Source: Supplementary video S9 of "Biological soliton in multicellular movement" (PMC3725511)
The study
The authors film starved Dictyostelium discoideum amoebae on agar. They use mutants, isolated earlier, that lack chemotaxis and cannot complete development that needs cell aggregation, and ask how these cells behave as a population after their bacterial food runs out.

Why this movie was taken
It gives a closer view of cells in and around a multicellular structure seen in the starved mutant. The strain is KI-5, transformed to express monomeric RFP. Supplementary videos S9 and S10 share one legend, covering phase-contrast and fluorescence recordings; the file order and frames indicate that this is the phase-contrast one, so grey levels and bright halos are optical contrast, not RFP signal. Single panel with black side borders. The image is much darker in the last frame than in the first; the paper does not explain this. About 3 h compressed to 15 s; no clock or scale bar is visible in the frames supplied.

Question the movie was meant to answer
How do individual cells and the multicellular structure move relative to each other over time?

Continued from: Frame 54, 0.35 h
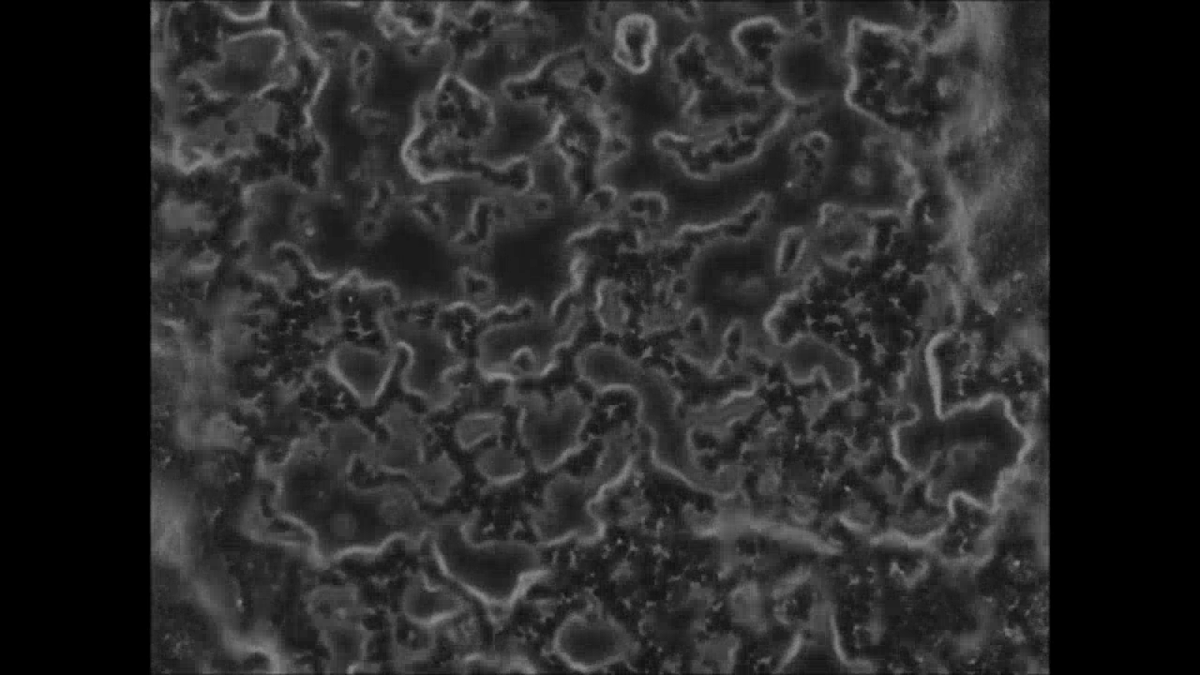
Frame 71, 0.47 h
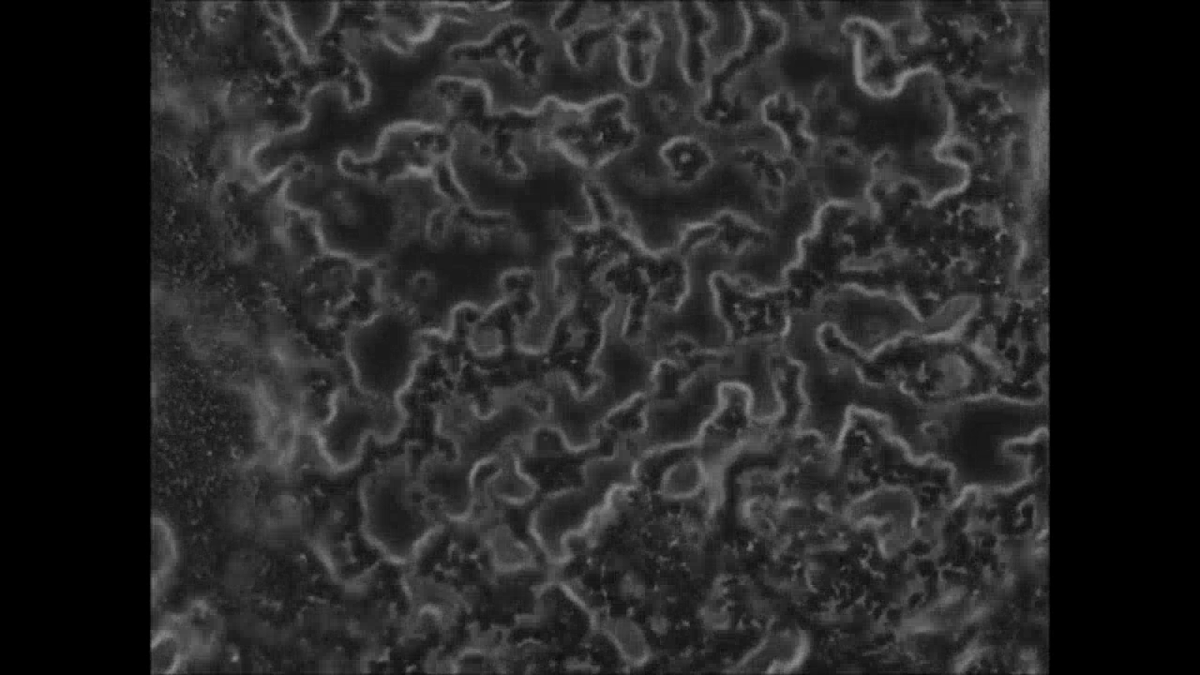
The second dense group has grown from an edge front into a broad mass, and the first has almost left, so dense groups here travel in succession along one direction. The first body's pale flank narrows steadily until only a sliver remains in view, and amoebae in clumps and chains occupy the ground behind it. Meanwhile, the newcomer's finely granular, tightly packed cells spread in behind a diffuse pale front, and its upper part, which trailed the lower end, now enters too. Drift of the whole field is unlikely, since the clearing in the carpet stays roughly in place and chains rearrange without a common shift.

Contact between cells probably sustains the shared heading without chemotaxis. In other work, KI cells that collide often follow tail to front, and a mutant lacking the adhesion protein TgrB1 rarely does this and forms no bands (PMC7213982). The newcomers may be taking up loose amoebae at their front as the first body sheds them at its rear; no cell can be followed in this contrast to prove it.

In the carpet, the clearing opens outward and joins a neighbouring gap, while cells close over its lower lobes.

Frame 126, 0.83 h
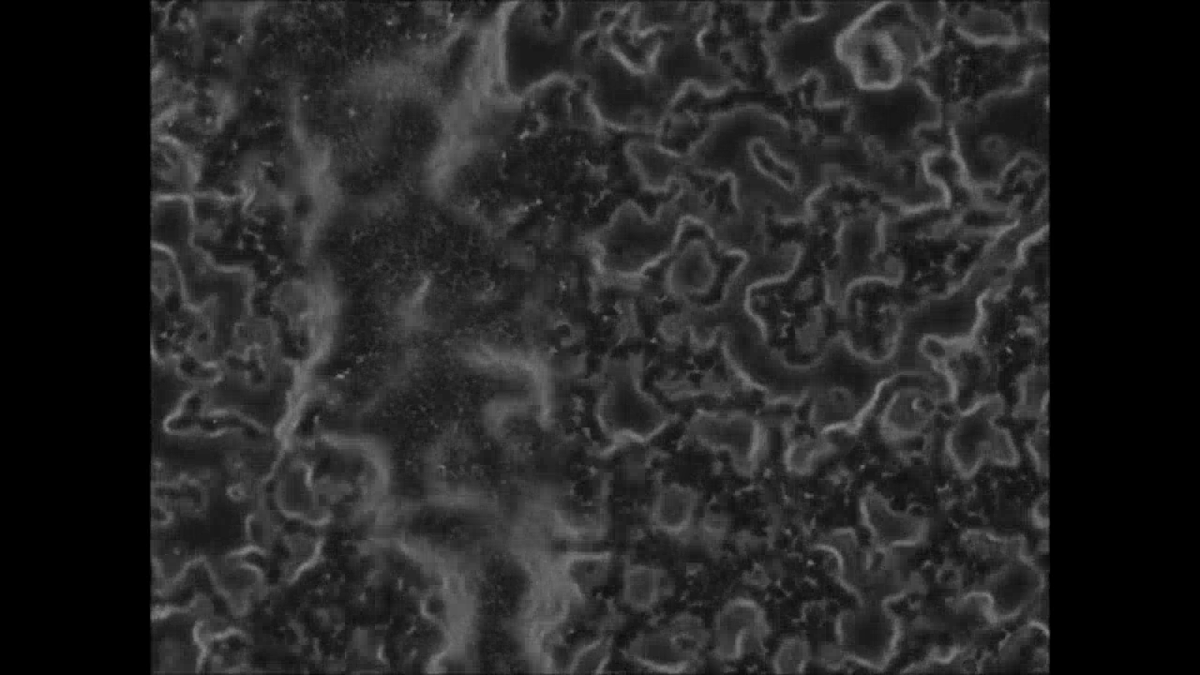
The second dense mass is now clearly a travelling band: its front and rear move the same way, and its tightly packed body crosses ground that held loose amoebae and bare patches at 0.47 h. The front advances fairly steadily, by a little over 1% of the field's width per minute, and from about midway a rear margin follows, leaving chains and clearings much like those ahead.

In the matching RFP recording, labelled cells in the band move together along its heading, so it does not slide over stationary cells. Yet they average about four-fifths of the band's own pace, so it must be taking up amoebae in front and shedding others behind. Loose labelled cells ahead crawl almost as fast but with no shared direction. Other work on KI cells also found bands outrunning their members (PMC7213982). Recruits probably adopt the heading by following the cells they touch, without chemotaxis; the movie does not show that contact itself.

Inside, pale-rimmed compartments split and merge as the band advances, so local pile shape changes faster than overall travel.

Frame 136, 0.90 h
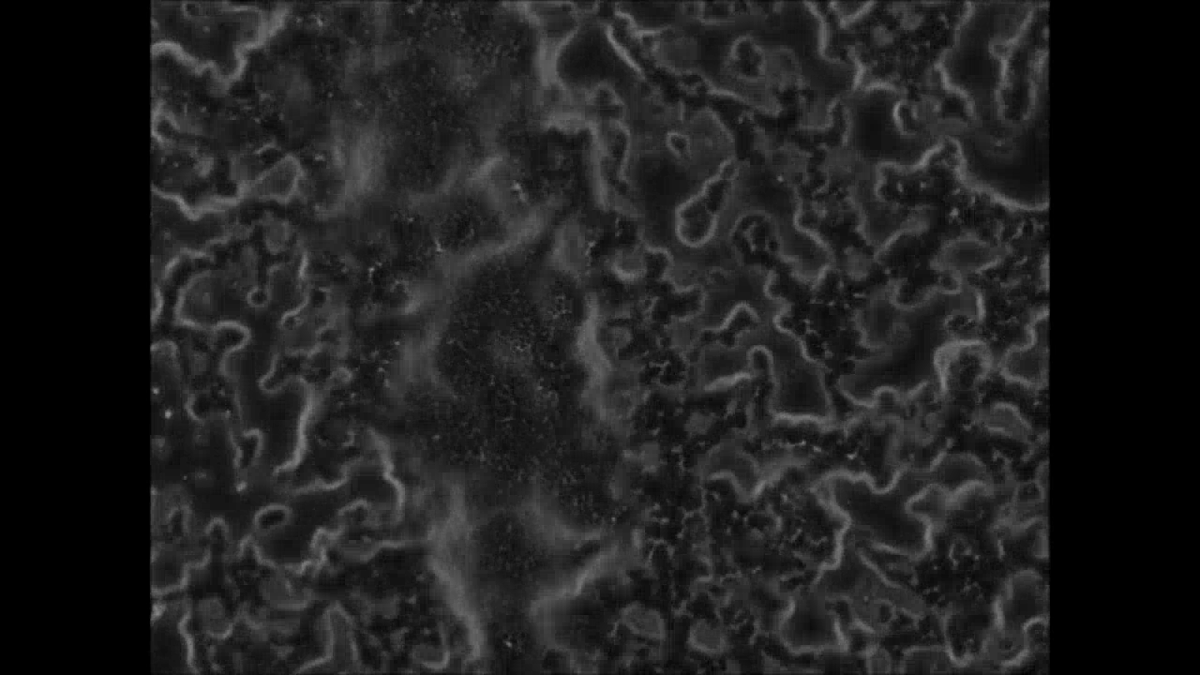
The travelling band keeps advancing, and its rear is being rebuilt from inside rather than simply dragged forward. A small pale streak within the dense mass lengthens into an oblique ridge, while the old rear border behind it breaks up. By the end this ridge bounds the rear of the central compartment, and chains of loose amoebae occupy the strip behind it. A strip of cells has therefore probably thinned and dropped out of the band, supporting shedding at the rear, though cells could also have crawled in from the wake.

The front changes in a similar way: its hooked inner rim shrinks to a patch and fades as a new pale margin appears farther forward, among formerly loose amoebae. The pale borders are thus probably short-lived changes in cell depth, not fixed walls. Cells may join the moving group through adhesive contact and resume undirected crawling when they lose it, but this is a guess, and no cell can be followed through the band.

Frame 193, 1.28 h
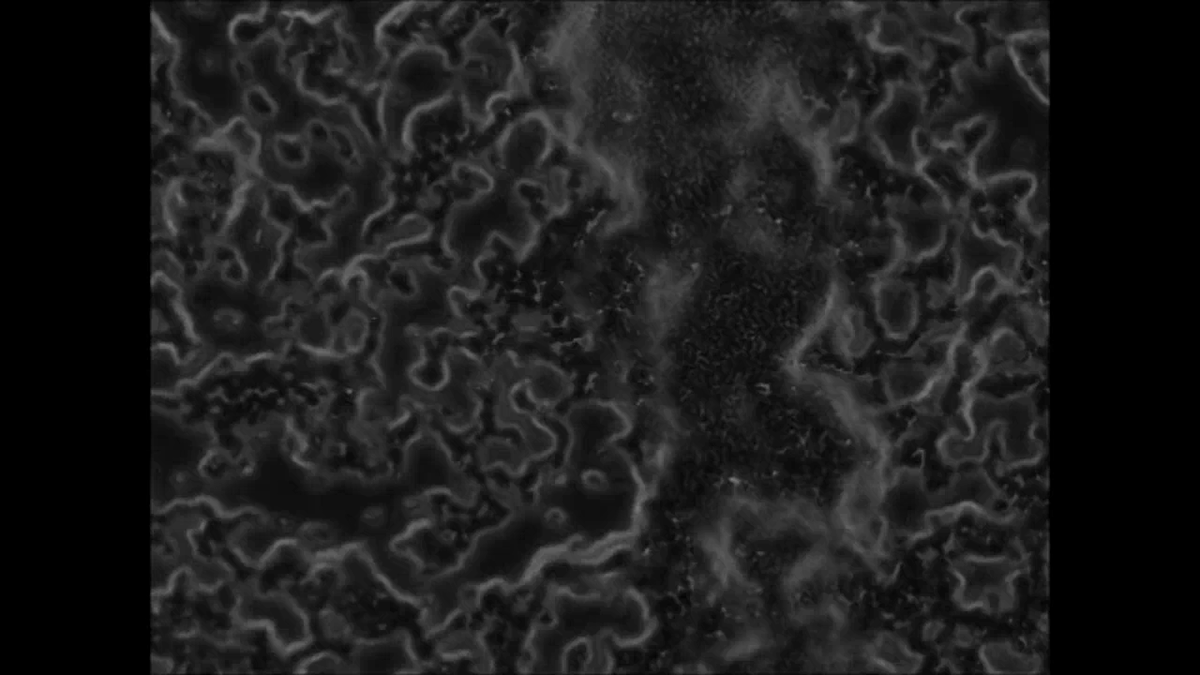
The band has now moved farther than its own width while staying about as wide, so it has vacated the ground it held at 0.90 h. The wake is not swept clean: amoebae repopulate it as chains and clumps much like those ahead, and the rear margin repeatedly frays into resolvable cells. Exchange is now visible in the matching RFP recording. A labelled amoeba that had wandered in place ahead is carried along after the front reaches it near 0.95 h, while another that entered with the band slips to its rear and is left in the wake by about 1.15 h. Recruitment in front is therefore roughly balanced by loss behind, and the form outlasts its membership.

The interior keeps reorganising. The oblique ridge becomes a peaked divider between two compartments, then dissolves as they merge, which weakens my view that it marked a newly shed rear. Around 1.17 h two new cross-borders set off a thinner zone between upper and lower lobes, which narrows again by 1.28 h. The lower end also thins before dense, pale-edged patches reappear there.

In the wake, amoebae draw aside around a wide bare clearing just behind the rear, consistent with undirected crawling and clumping.

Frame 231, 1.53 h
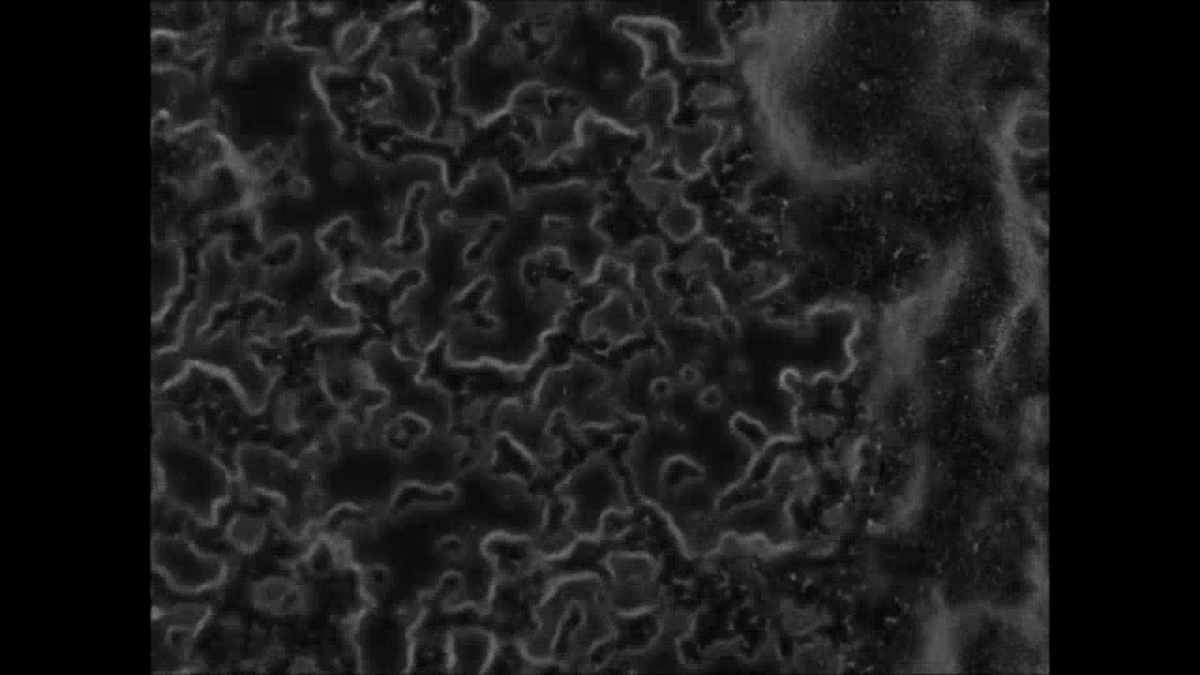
The band keeps travelling, and it survives another near-break across its middle. Its dense mass pinches into upper and lower lobes, separated by a thinner zone where single amoebae can be made out. The lobes nevertheless advance together, and by the end a nearly continuous pale front spans the gap, while the rear stays notched there. Shared direction therefore probably does not need one uniformly deep pile; adhesive contact through a thin layer may be enough, though this is a guess.

The rear has gained somewhat on the front, so the band narrows by roughly a fifth and its leading edge is now close to leaving view. Loss behind may be running slightly ahead of recruitment in front, or the cells may be packing closer. Loose amoebae and bare patches ahead disappear under the front, while chains and clumps reappear behind. Labelled cells in the RFP recording still move together within the band, so it is not sliding over stationary amoebae. The wide clearing behind the rear at 1.28 h has been broken up by chains, and new ones have opened nearer the current rear, as undirected crawling and clumping would produce.

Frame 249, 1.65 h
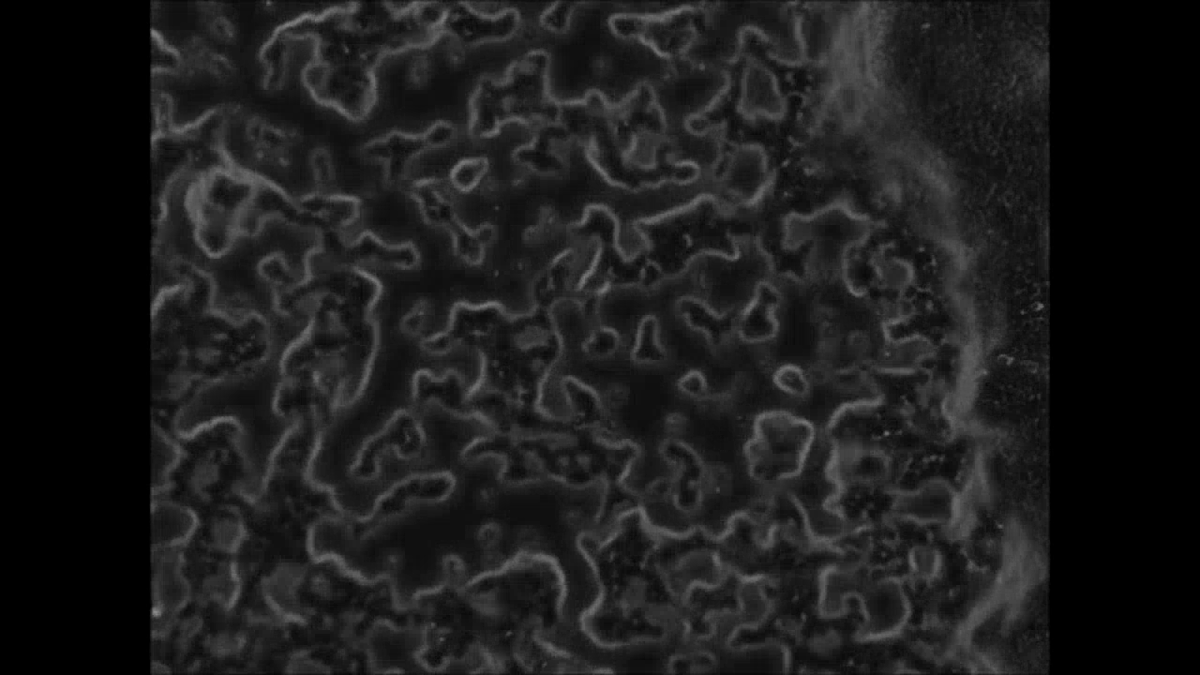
The band has mended the break at its rear and kept moving. The upper lobe's inward-curling rim opens out, the lower lobe's pale rim extends to meet it, and from about 1.59 h one slanting rear margin runs past both. The lobes advance by similar amounts, supporting a shared direction across the thin zone. Amoebae in the part of that zone left outside soon separate into chains and clumps around bare agar, probably shed as adhesion to the group failed.

A small clump just behind the rear stays almost exactly in place throughout, unless it only marks a fault in the agar. Either way, field drift cannot explain the band's advance, and nearby loose amoebae are not dragged along. Farther back in the wake, amoebae build a small pale-edged pile, perhaps local clumping or the start of another group.

The front has left view, so recruitment can no longer be compared with shedding, and no cell can be followed across the rear.

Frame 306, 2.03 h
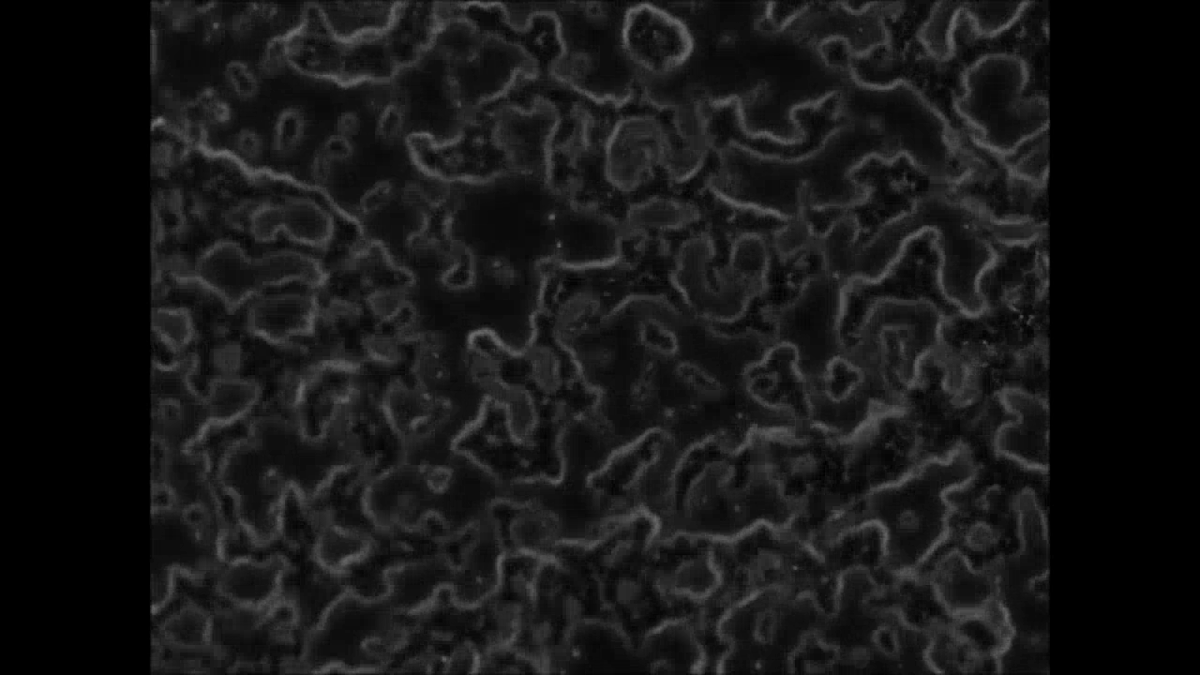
The travelling band has crawled out of view without dragging the rest of the population along. Its slanting rear keeps moving the same way: the lower part leaves first, and the upper corner narrows until it is gone by about 1.91 h. Amoebae now occupy the ground it covered. In the matching RFP recording, labelled cells in this wake still crawl actively but with no shared direction, as expected if cells that drop out lose the band's heading while keeping their motility.

The strip just behind the rear starts as scattered, individually resolvable amoebae. As the band moves off, chains and clumps spread into this strip, leaving only small scattered patches by 2.03 h. The wake cells can therefore still stick together, but they show no shared direction, so adhesion alone is probably not enough. Keeping a heading may need the sustained contacts of a dense group, though this is a guess.

The pale-edged pile farther back is lost by 1.72 h, so it was passing clumping, not a new group. No second band has formed in the wake.

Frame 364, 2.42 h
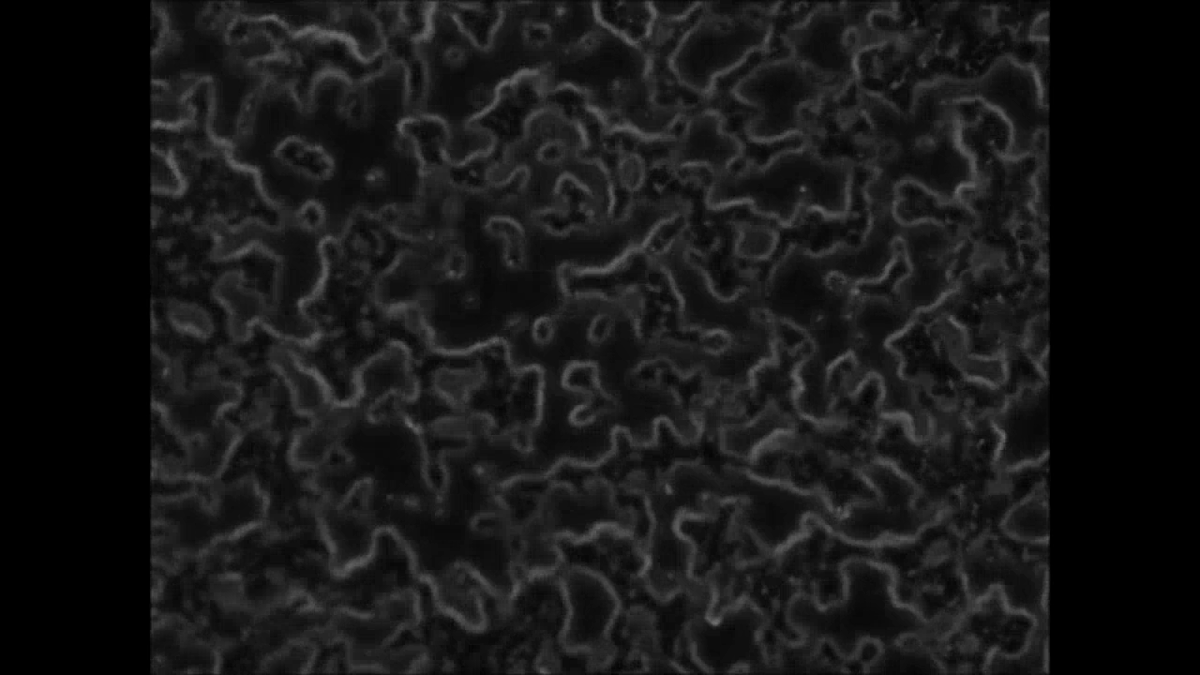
The population left behind has settled into continual turnover without collective travel. Amoebae keep linking into chains and small islands and breaking apart again, so completely that few outlines can be matched from one moment to the next. Yet the broad layout changes little: the ground left of centre stays more open and the lower part more crowded. Undirected crawling with short-lived adhesion would produce this, since cells swap neighbours quickly but spread over longer distances slowly.

Finely scattered amoebae on the side where the band left become more extensive around 2.23 h, then give way again to chains, leaving patches mainly toward the upper corner. My 2.03 h account of steady replacement by chains was therefore too simple; scattering is probably reversible.

No new front crosses the field, although the cells remain crowded and sticky. Contact alone therefore does not readily start a band here; enough cells may need to become dense and aligned together, which is a guess. Exchange with a band cannot be tested in this interval.

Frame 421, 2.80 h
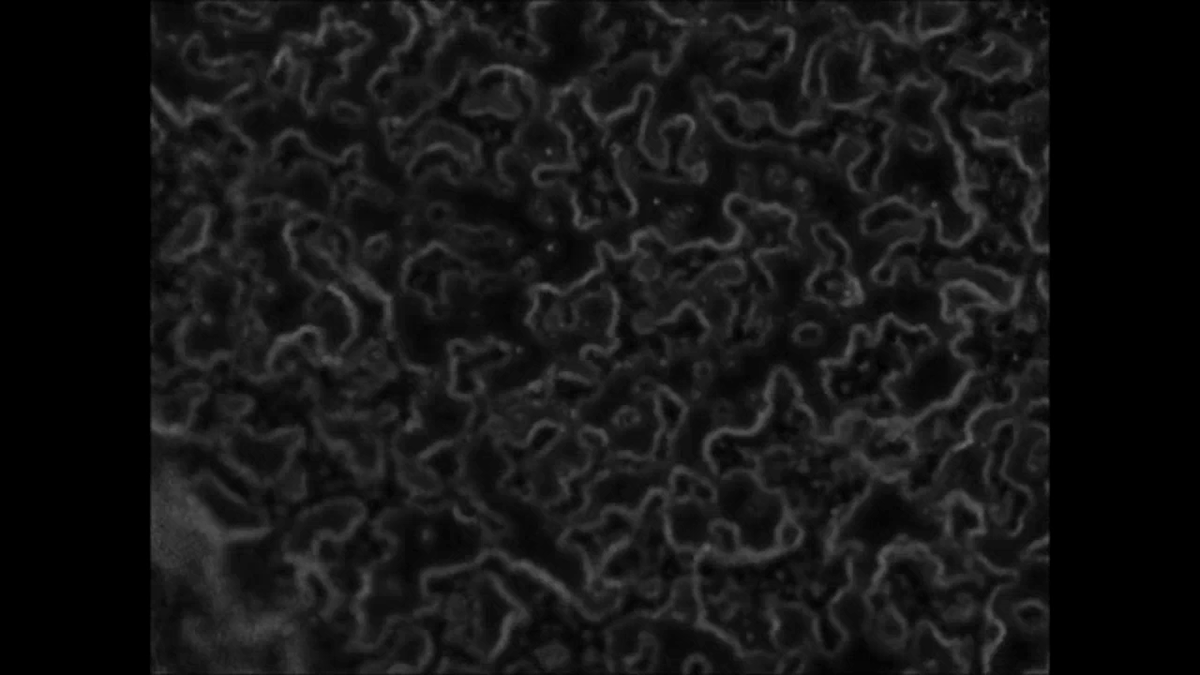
A third dense group is probably now entering the field, from the same side as the previous band. For most of the interval the loose amoebae only keep turning over, linking into chains and islands that break up again. By 2.73 h a diffuse pale zone shows at the lower corner on that side, and by 2.80 h it has spread inward as a finely granular patch, much as the second band looked when it first appeared at that corner from about 0.25 h. It is still only a corner, so a stationary pile spreading locally remains possible.

If it is a band, such groups recur and come from one side, which suggests they form elsewhere and travel in, perhaps from a shared source of crowded cells. In other work, a pellet of KI cells can act as such a source and send out successive bands (PMC13710842). That would fit my guess that the wake does not readily start one itself. Amoebae just ahead stay in ordinary chains, neither drawn toward the front nor heaped against it, so any recruitment probably needs contact. No cell can yet be seen joining.

